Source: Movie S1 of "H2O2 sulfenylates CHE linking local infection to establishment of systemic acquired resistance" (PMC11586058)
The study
The authors infect half-leaves or whole lower leaves of Arabidopsis thaliana with Pseudomonas syringae pv. maculicola (Psm) ES4326, with or without the effector AvrRpt2, and test which signals link a local infection to salicylic acid production and resistance in uninfected tissue.

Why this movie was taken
It is the wild-type (Columbia-0) recording in a set of live imaging movies of reactive oxygen species (ROS); matching movies show fmo1 and rbohD mutant leaves. The leaf was inoculated with avirulent Psm ES4326/avrRpt2 (OD600 0.01). ROS are reported by the dye 2',7'-dichlorodihydrofluorescein diacetate, shown in false colour; no colour key is given, but blue is probably low and red to white high. Single panel, one leaf in view. The text compares inoculated (local) with neighbouring untreated tissue, but no label marks which part was inoculated. The printed clock runs from 0 to 1420 min over 72 frames, about 20 min apart; the delay between inoculation and 0 min is not stated here. No scale bar.

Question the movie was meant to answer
Does the ROS signal change in a wild-type leaf after inoculation, and if so, where and when?

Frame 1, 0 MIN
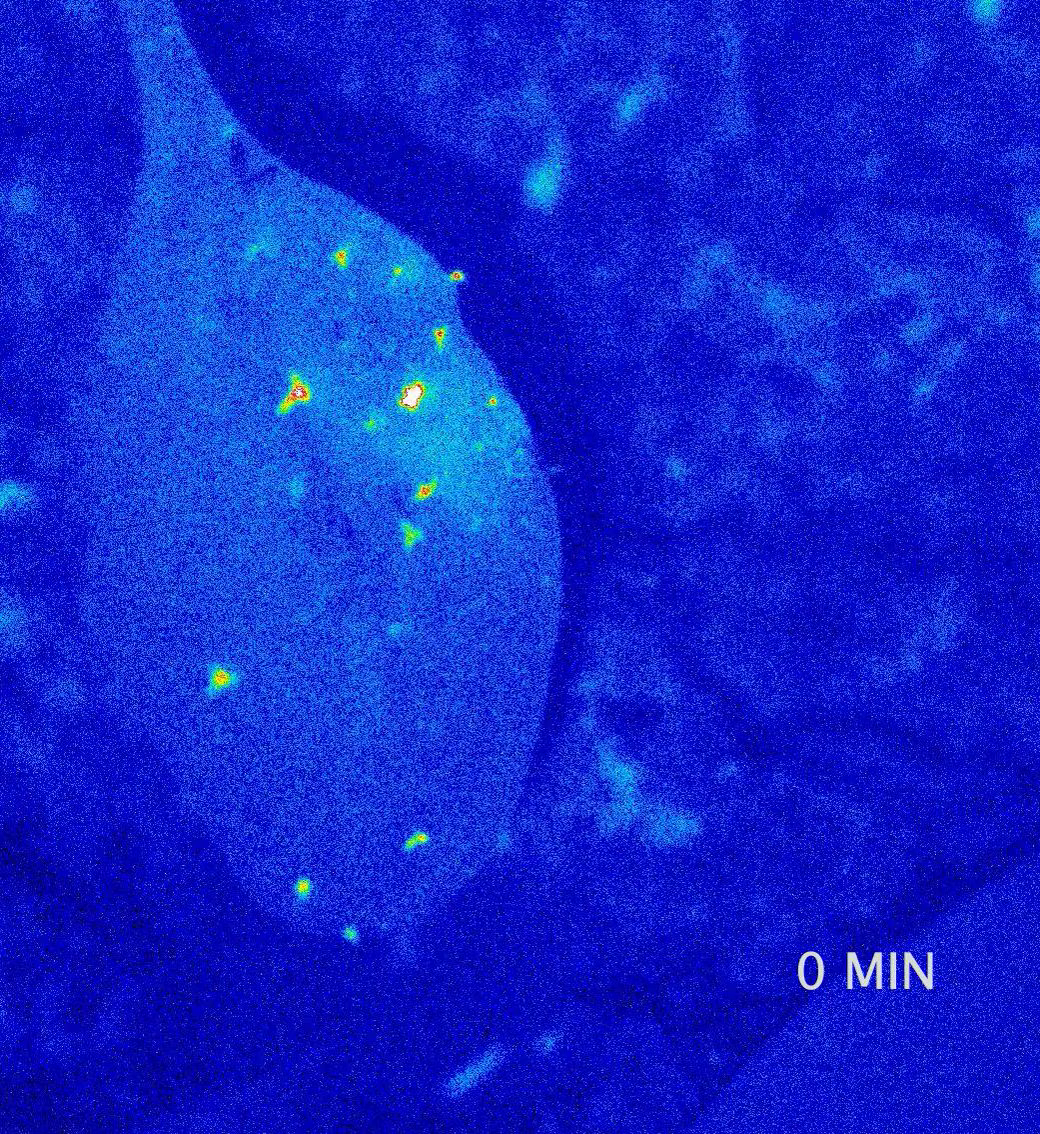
The system is a single attached Arabidopsis leaf, its petiole entering the blade at the base and its tip at the far end, challenged with Psm carrying AvrRpt2. From other work, AvrRpt2 cleaves the host protein RIN4, which activates the immune receptor RPS2 (PMC13378167). Infected cells then load the apoplast with superoxide and hydrogen peroxide, largely through the plasma-membrane NADPH oxidase RBOHD, and may die in a hypersensitive response. The dye enters cells, is trapped by esterases and fluoresces once oxidised. It reports general oxidation rather than one ROS species, and because oxidised dye can persist, brightness partly reflects history. The movie asks whether oxidation stays in infected tissue or also arises in untreated tissue, and when.

At clock 0 most of the blade sits at a low, fairly even level, barely above the surroundings, so no leaf-wide burst is under way. A modestly raised, diffuse patch occupies one side of the basal half, around the most intense spot. This could be early oxidation in inoculated tissue, a response to handling, or uneven dye uptake. The other scattered spots, some three-pointed and one at the margin, are probably trichomes or small injuries holding dye, not infection foci. Two small low-signal islands already lie tipward of the patch and a V-shaped one marks the base of the blade; these are probably wounds from inoculation or handling, or tissue that took up little dye.

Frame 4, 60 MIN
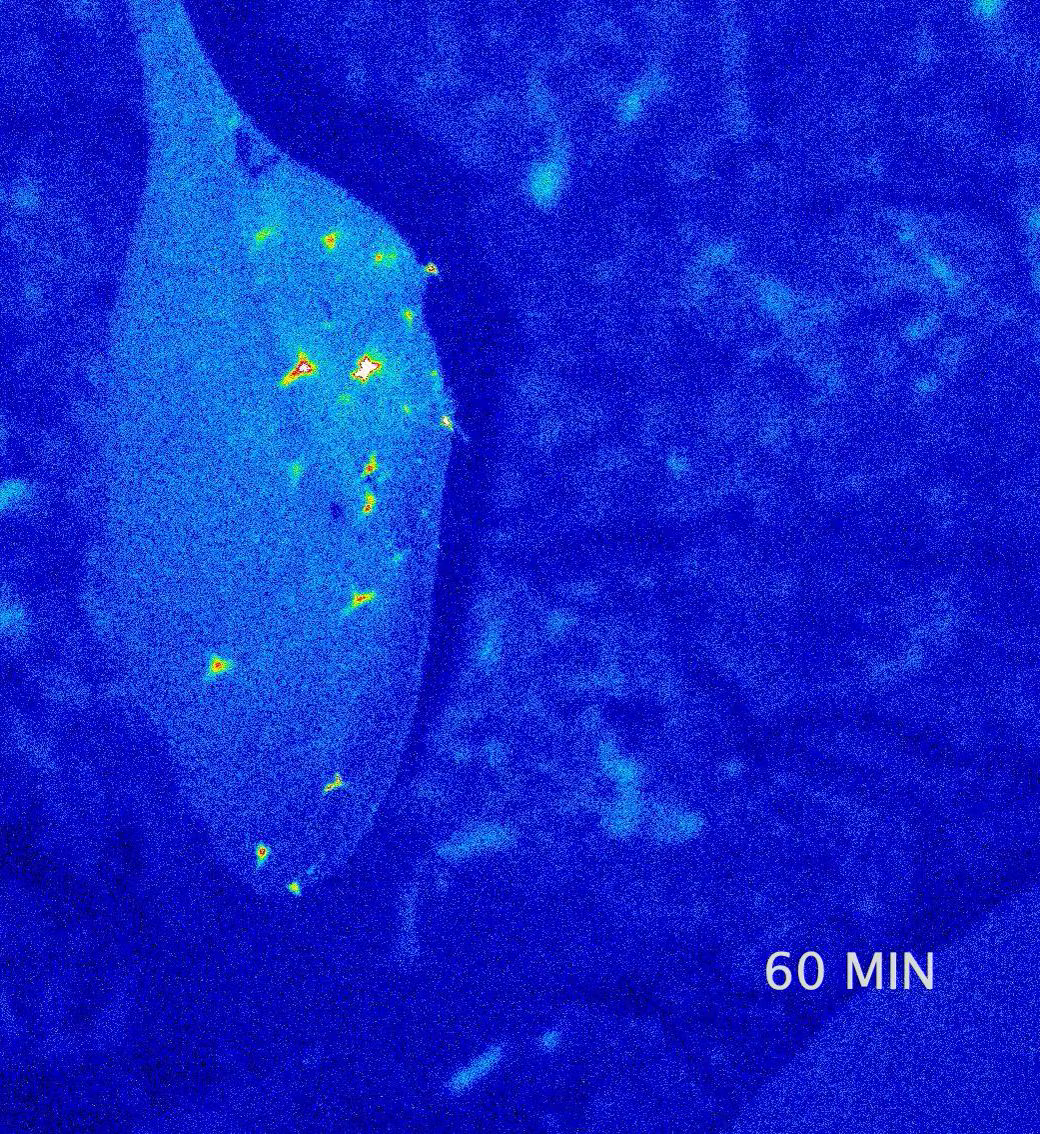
The whole leaf gains a little oxidised dye in the first hour, while the half of the blade that carried the raised patch curls inward. The patch brightens mostly within 20 min and then holds. The opposite half also rises by about 60 min, although it barely deforms, so tilting tissue cannot explain all of the gain. A general, early rise of this kind fits dye loading and slow background oxidation, or a response to handling, better than a local immune burst. The patch stays brighter than the opposite half throughout, but no oxidative wave crosses the leaf.

The outer margin draws toward the midrib, mostly between 20 and 60 min, so that the two large trichomes end at little more than half their starting distance; the tip pulls back and the opposite margin stays almost in place. Ordinary leaf movement or a temporary loss of turgor in that half could do this, and nothing here shows cell death. Several point sources now show clearer branches, strengthening their identity as trichomes; their brightening may be a matter of viewing angle rather than ROS.

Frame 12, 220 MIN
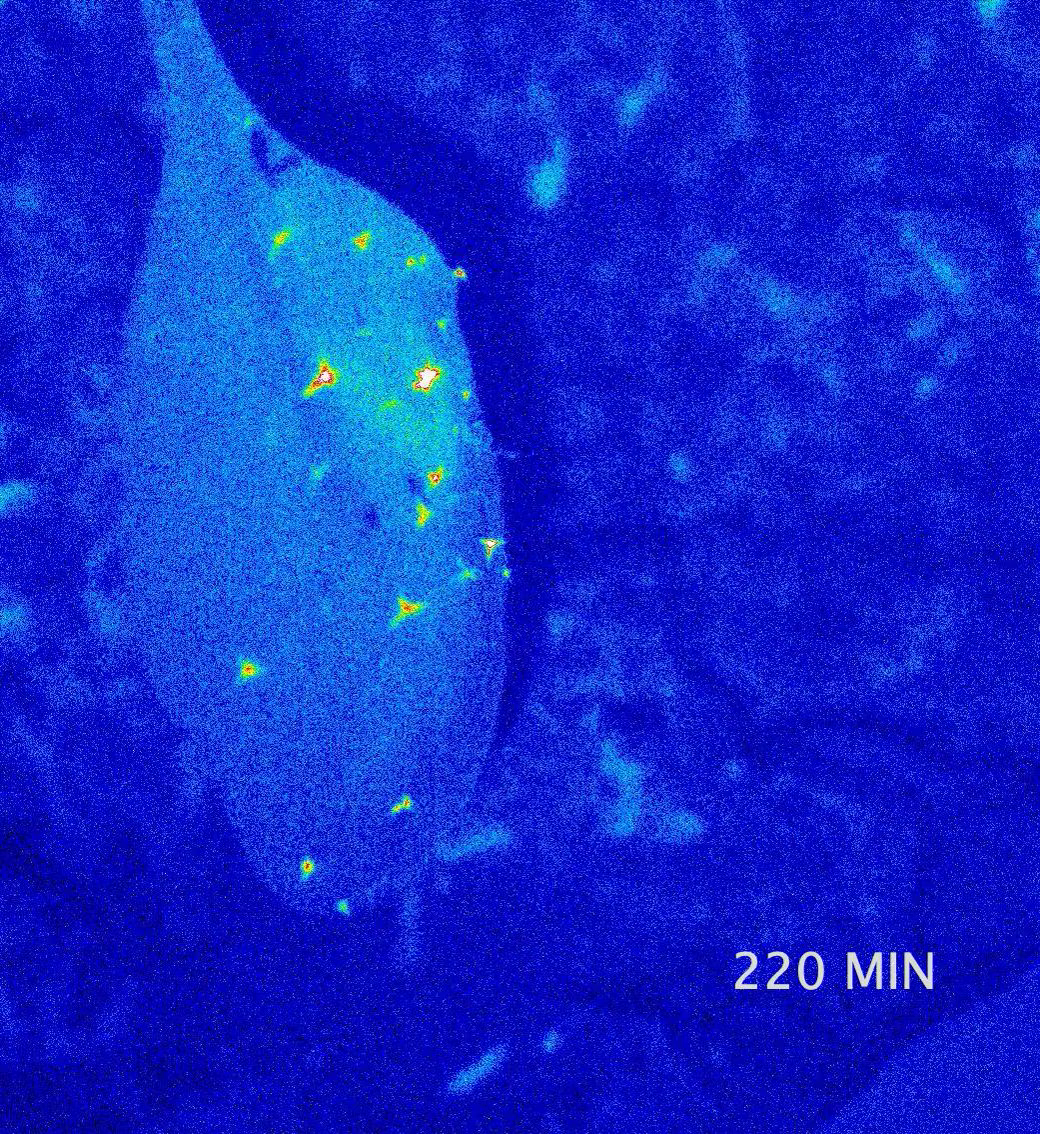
Mesophyll on the previously curled side of the blade keeps a local oxidation zone, but adds little to it. Between the two large trichomes and the outer margin the signal stays close to the level it had by 20 to 40 min, rising at most slightly to 220 min, with a small gain toward the leaf base. The zone looks broader because this half opens back out and comes into view again. Opening tissue should dilute the signal, so the slight gain could be slow new oxidation, though uneven dye loading or a changed viewing angle could contribute. From other work, effector-triggered ROS rises more slowly than the first pattern-triggered burst and lasts longer (PMC10152679), so a strong local rise need not have started yet. The opposite half and the tip region stay low and nearly flat, so there is no spread into neighbouring tissue.

The half-blade curls most tightly near 80 min and then recovers, its margin and trichomes moving outward. Such a quick, nearly complete reversal argues against cell death; leaf movement or a temporary water deficit, perhaps after handling, fits better.

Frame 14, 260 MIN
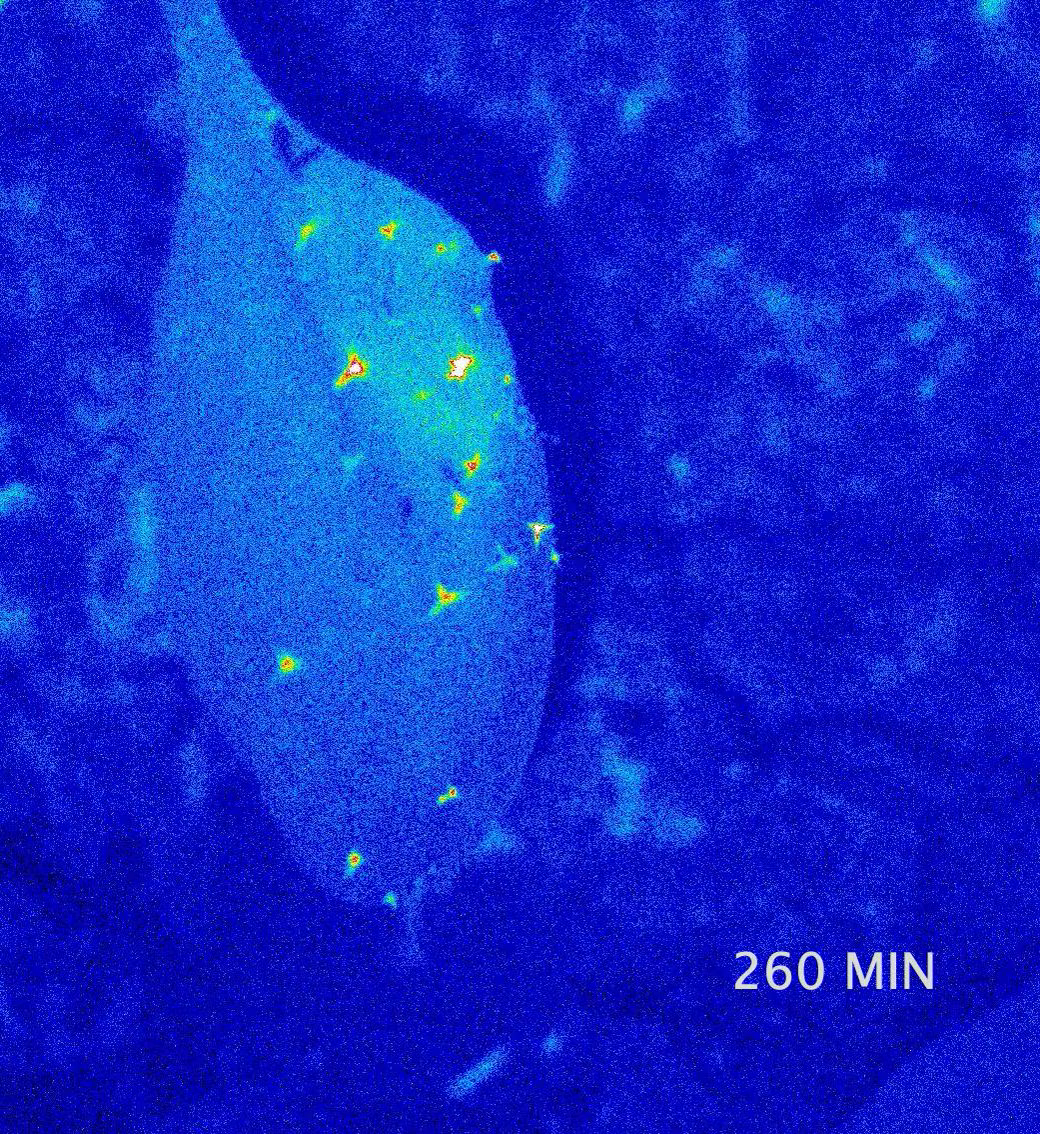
The oxidised zone holds its place in the tissue while the whole leaf moves. The diffuse signal stays between the two large trichomes and the outer margin as they shift together, so it belongs to those cells rather than to uneven lighting of the field. Any gain in brightness is slight. The signal is strongest here, weaker toward the base of the same half, and drops near what appears to be the midrib. That would fit a response confined to one inoculated half, though uneven dye loading remains possible. The opposite half and the tip show no separate rise, so there is still no evidence of spread.

The blade swings steadily sideways, its tip travelling farther than its base, and trichome spacing widens only slightly. Arabidopsis leaves lack a pulvinus and move by unequal growth across the petiole and blade, so this is probably ordinary leaf movement. The continued opening gives no sign of tissue collapse.

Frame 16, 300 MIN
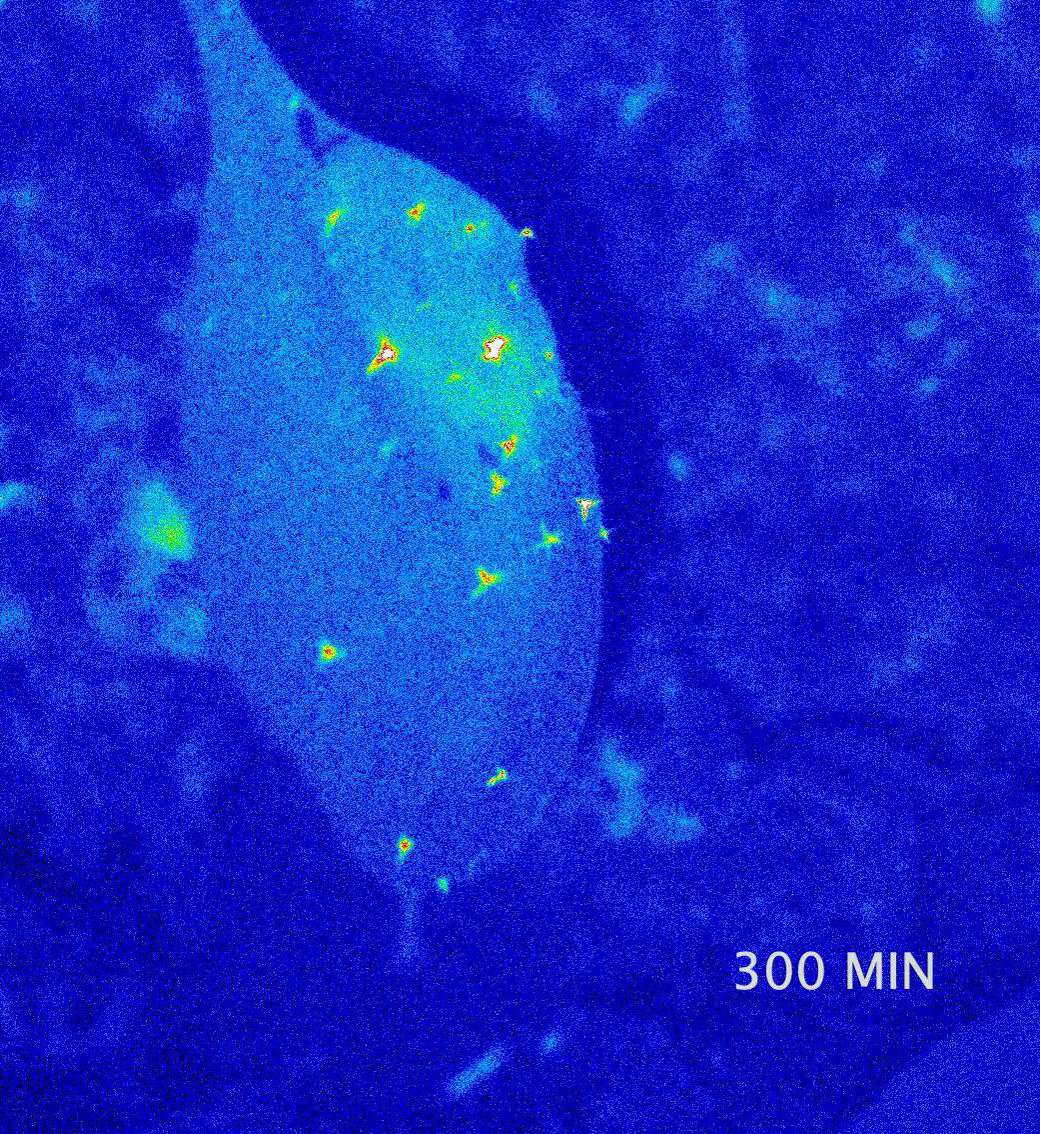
The oxidised zone stays confined as its edges become easier to trace. Mesophyll between the two large trichomes and the outer margin gains slightly in signal. The zone stops along the midrib and, toward the tip, along an oblique line from the midrib-side large trichome toward the margin. Such edges could follow a lateral vein, since leaf veins can limit the spread of infiltrated fluid, so this may mark where bacteria or dye entered rather than where an ROS signal halted. The basal part of the same half remains moderately raised, while the opposite half and the tip show no distinct front.

The leaf keeps swinging steadily, tip farther than base, with trichome spacing and blade width almost unchanged. That fits petiole-driven movement and shows no shrinkage of the responding tissue, so visible hypersensitive collapse has not begun. The bright patch beside the opposite margin lies on the background uncovered by the moving blade and is not systemic ROS.

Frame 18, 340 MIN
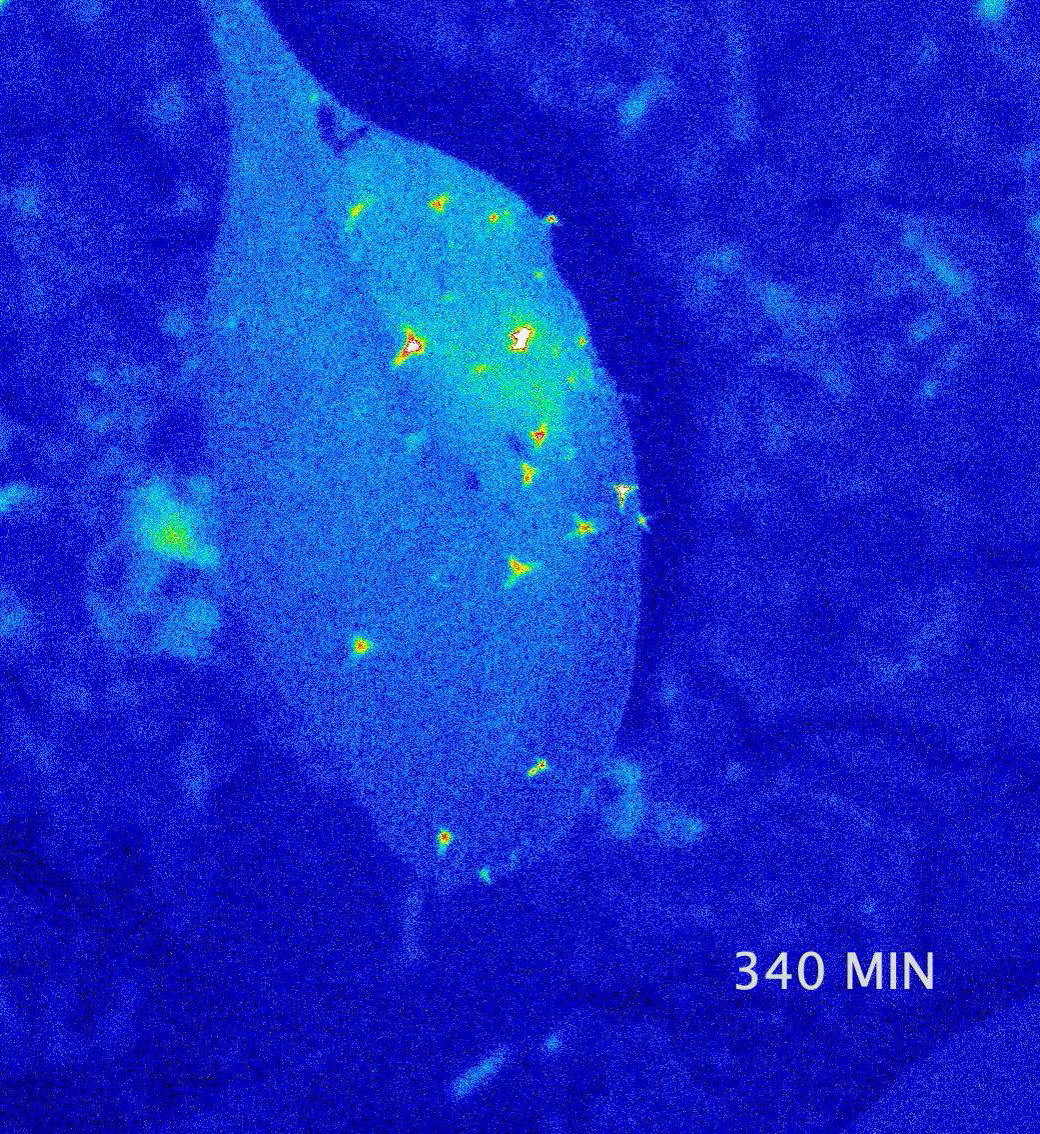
The oxidised zone has reached a near plateau and shows no sign of travelling. Mesophyll between the two large trichomes and the outer margin keeps about the same signal from 300 to 340 min, and its edges still follow the midrib and the oblique line toward the tip. Because oxidised dye can persist, a steady signal may mean ROS production has slowed, or that continued oxidation is being balanced by leakage and bleaching. The opposite half and basal blade may be very slightly brighter, but the change is too small and diffuse to call a systemic response.

The leaf keeps swinging, its tip still moving farther than its base. The middle of the outer half also broadens a little, as trichomes near the margin draw away from those nearer the midrib. The responding half is therefore still flattening rather than shrinking, so its cells give no sign of the water loss and collapse of a macroscopic hypersensitive response.

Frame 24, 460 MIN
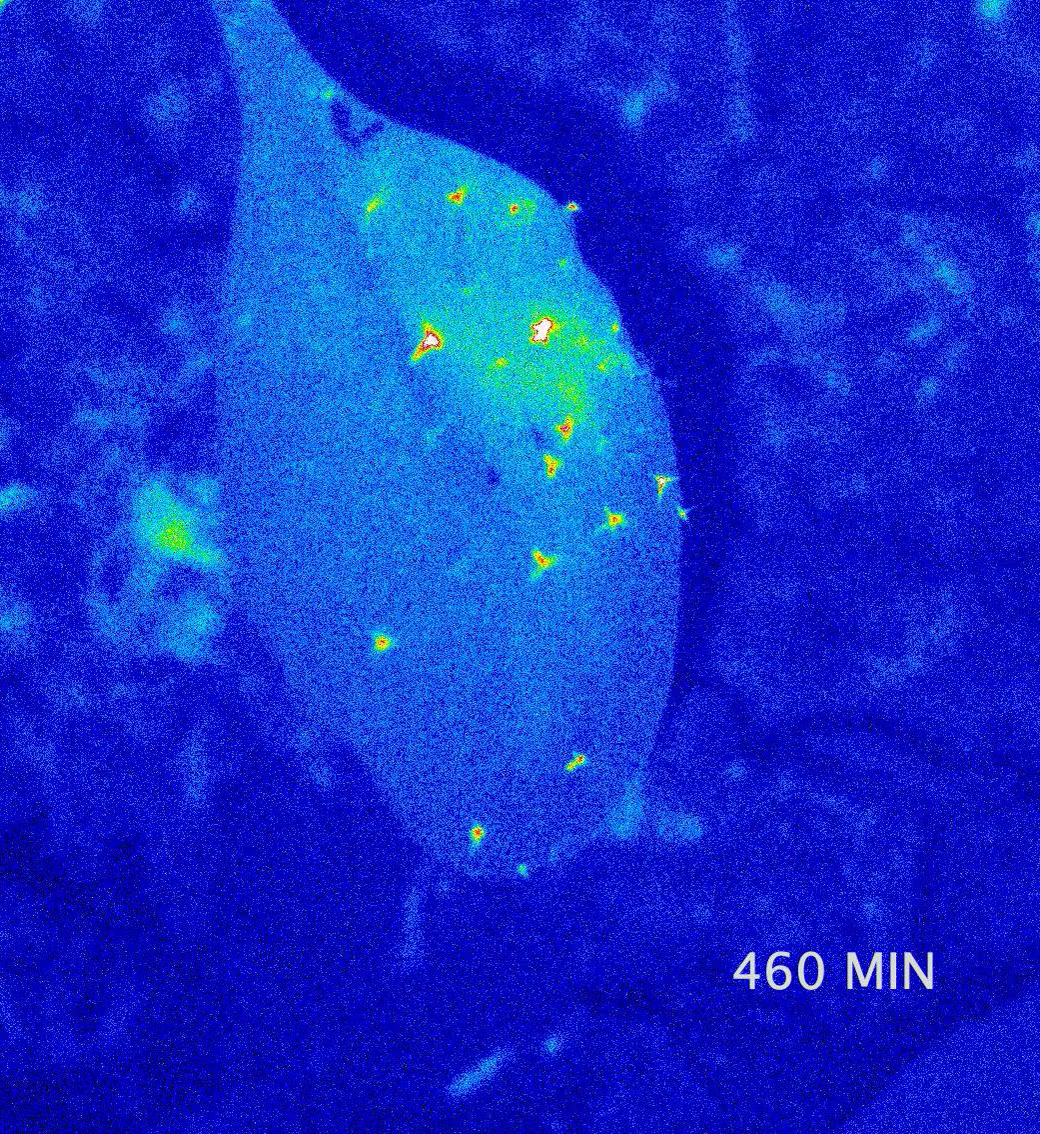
Mesophyll in the responding zone is still accumulating oxidised dye, so the near plateau at 340 min was at most a pause. The gain is slow and uneven: it is clearest on the marginal side of the largest trichome and down to the next trichome toward the tip, with much less near the midrib. The outer half also broadens, its marginal trichomes moving away from the inner ones while the two large trichomes keep their spacing. Flattening should spread the signal thinner, which favours continuing oxidation, probably sustained RBOHD activity, over tissue crowding.

The zone intensifies within its old edges along the midrib and the oblique line, as expected if only cells exposed to bacteria respond strongly. The opposite half and distal blade stay at their earlier level, with no front or new focus, so slow dye oxidation across the whole leaf does not explain the local gain. The leaf's swing slows almost to a stop by 440 min. The responding tissue still shows no visible hypersensitive collapse.

